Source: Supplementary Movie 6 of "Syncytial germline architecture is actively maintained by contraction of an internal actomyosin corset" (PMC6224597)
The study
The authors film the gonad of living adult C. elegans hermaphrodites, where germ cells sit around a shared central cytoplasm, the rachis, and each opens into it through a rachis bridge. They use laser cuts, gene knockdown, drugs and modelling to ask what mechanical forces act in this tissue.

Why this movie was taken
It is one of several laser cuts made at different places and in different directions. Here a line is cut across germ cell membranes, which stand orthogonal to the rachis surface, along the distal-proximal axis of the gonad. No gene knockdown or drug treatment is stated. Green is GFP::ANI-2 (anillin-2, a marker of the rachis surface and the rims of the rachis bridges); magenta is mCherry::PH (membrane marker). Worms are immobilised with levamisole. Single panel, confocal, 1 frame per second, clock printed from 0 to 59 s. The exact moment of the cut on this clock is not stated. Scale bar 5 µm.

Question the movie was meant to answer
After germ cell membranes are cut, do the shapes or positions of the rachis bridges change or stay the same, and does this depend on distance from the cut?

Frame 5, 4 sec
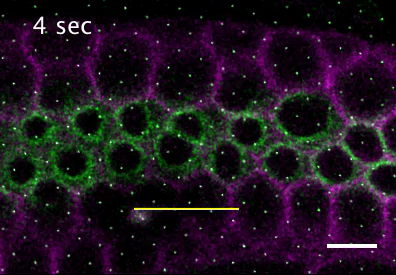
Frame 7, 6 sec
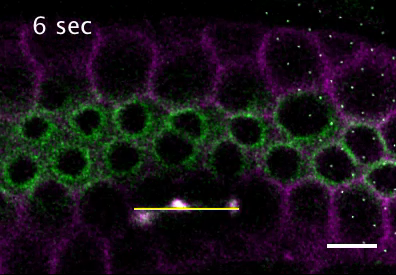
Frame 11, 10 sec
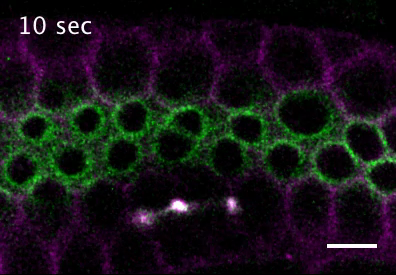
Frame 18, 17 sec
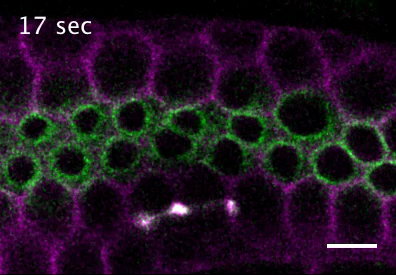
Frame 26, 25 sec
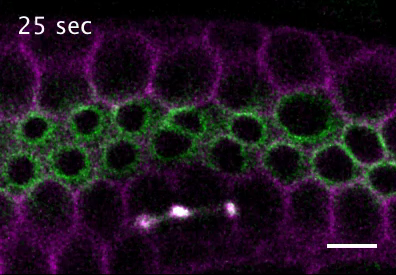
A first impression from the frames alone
Cutting germ cell walls lets the rachis surface bow inward slowly, in a distance-graded and lasting way. In the frames, the two nearest bridges move away from the cut most, their neighbours less, and the end bridges mostly share tissue drift. The gap from facing rims to damage spots grows by about 1.2 to 1.4 µm, over half of it by 31 s, and survives the back-and-forth drift. This suggests the lateral walls bear outward tension against the rachis cortex, with a coupling range of only a few bridges and slow, drag-limited release. Swelling of wounded cells would push the same way, so the cause is open.

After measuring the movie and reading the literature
Cutting germ cell walls makes the rachis bow inward
In one worm, after a laser cut the side walls of a few germ cells, the nearby surface of the shared central channel bowed away from the cut by up to about 1 µm within a minute, most beside the cut; the source paper already reports this gradual displacement, and the cause is not tested by the movie.

What the movie cannot show comes first. It is one cut in one gonad, and no listed movie has a UV exposure without cutting, a cytoplasm-only cut, or a wall cut without myosin. The cause is therefore inferred.

Germ cells stand like bricks around a shared channel, the rachis, and their side walls meet a contractile sheet lining it. Here a laser line crosses several walls but not the sheet. If walls hold the sheet outward, cutting them should let it move inward.

The inward motion is real. With each bridge registered on far bridges other than itself, 7 of 7 bridges near the cut moved inward, from 0.96 µm beside it to 0.25 µm, while 7 of 7 far ones stayed between -0.21 and +0.10 µm; displacement falls with distance (rank correlation -0.90). A chord test without registration agrees. Across 35 sets of reference bridges, 5 of the 7 always keep their direction; L6 and U5 do not, so the outer reach of the gradient is uncertain. Both rows move the same way, unlike a focus change through a tube. Motion begins with the beam, reaches 0.3 µm by 10 s and creeps to about 0.8 µm without returning. The first reader's 1.2-1.4 µm gap mixes in debris moving basally.

Release of wall tension best fits the place, direction and gradient, and I give it 65% as the main cause. Against it, the cut group widened from 15.82 to 16.82 µm and its left neighbour narrowed by 0.52 µm, hinting at swelling. Against swelling, the right neighbour barely changed, uncut cells on the far side also widened by up to 0.28 µm, and an outward basal shift was clear in only 1 of 3 strips. One optical slice cannot give volume.

Shape is less tidy than position: by aspect ratio 4 of 7 near bridges elongated, two became rounder, and 2 of 7 far ones elongated as well. This is not the paper's circularity measure, so it does not overturn its pooled plot.

The main finding is not new. The source paper shows this movie in Fig. 2g, plots circularity in Fig. 2j, reports 'gradual displacement of the adjacent cells' with distant bridges unaltered, and concludes that inward radial force is balanced by membrane tension. Its review file calls the displacement rapid, and its Discussion mentions possible hydrostatic pressure. Later papers I opened cut the rachis surface or pumped cytoplasm; none cut walls in the passages read. What is left is a distance profile and a possible swelling component, both from one animal.

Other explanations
1. Swelling or raised pressure in the wounded cells (about 25% as main cause; about 40% as contributor). For: cut group 6% wider against -2% to +1% for two upper cells and most uncut lower ones; left neighbour 5.26 to 4.74 µm. Against: right neighbour narrowed only 0.11 µm; one upper, uncut cell widened 0.28 µm and another 0.14, so part of the widening may be general axial stretch; a clear basal outward shift was measured in 1 of 3 cut strips (259 to 267 px), was about 4 px in a second and was unreadable in the third, and basal peaks jumped in uncut strips as well. One slice gives no volume; severed ties under normal turgor could bulge too.
2. Collateral UV damage relaxing the corset in plane (about 10%). For: L4-L5 spacing 5.25 to 5.82 µm, L5 opened about 15% early and rounded up, GFP near the cut dimmed. Against: no hole opened in the green sheet, as it does in rachis cuts.
3. Drift, tilt or focus (under 3% for L3-L5). Against: three registrations, chord test, held-out test; both rows move the same way, whereas focus change through a tube should move them oppositely. Late area loss of U3 (-13%) and U4 (-19%) may partly be focus.
4. Bleached rims biasing the fit (under 3%): the less-bleached opposite row and magenta apical edges move as well.

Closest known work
Nearest: PMC6224597 (the source, opened): same movie, observation and interpretation. Left as new: only a per-bridge displacement-distance profile and the widening of the cut group, in 1 gonad. PMC10112912 (opened passages): restates that corset contraction balances outward membrane tension; cuts the rachis surface, not walls. PMC8548275 (opened passages): pressure and cortical tension as a hydraulic system, tested by pumping cytoplasm; no wall cut in the passages read. PMC11376560 (opened passages): point cuts on the apical cortex between bridges; no wall cut in the passages read.

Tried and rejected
Rim-to-debris gap as a measure of rachis motion: rejected, debris moves. Drift, tilt or focus as the cause of L3-L5 motion: rejected. Gradient claims for L6 and U5: kept only as uncertain, since some reference subsets reverse their sign. Clean near-versus-far shape change by aspect ratio: not found. Swelling 'in every direction': narrowed, because the basal shift is clear in only 1 of 3 strips and uncut strips also jump. Left wall at y 200-214 just after the cut: spot contamination; y 186-200 used. Severed inner walls and some basal-row walls: tracks wandered, unused. Lower cell at 333-378 px narrowed 0.42 µm but with 0.1 µm error and an unstable wall peak; unused. Movie 4 spot tracking failed. Magenta falls to about half by 8-9 s and partly returns by 21 s over a large area; treated as a fluorophore or UV effect, which makes dimming of walls weak proof of cutting. Visible positive case: the Movie 3 control rachis cut opens within 1-3 s.

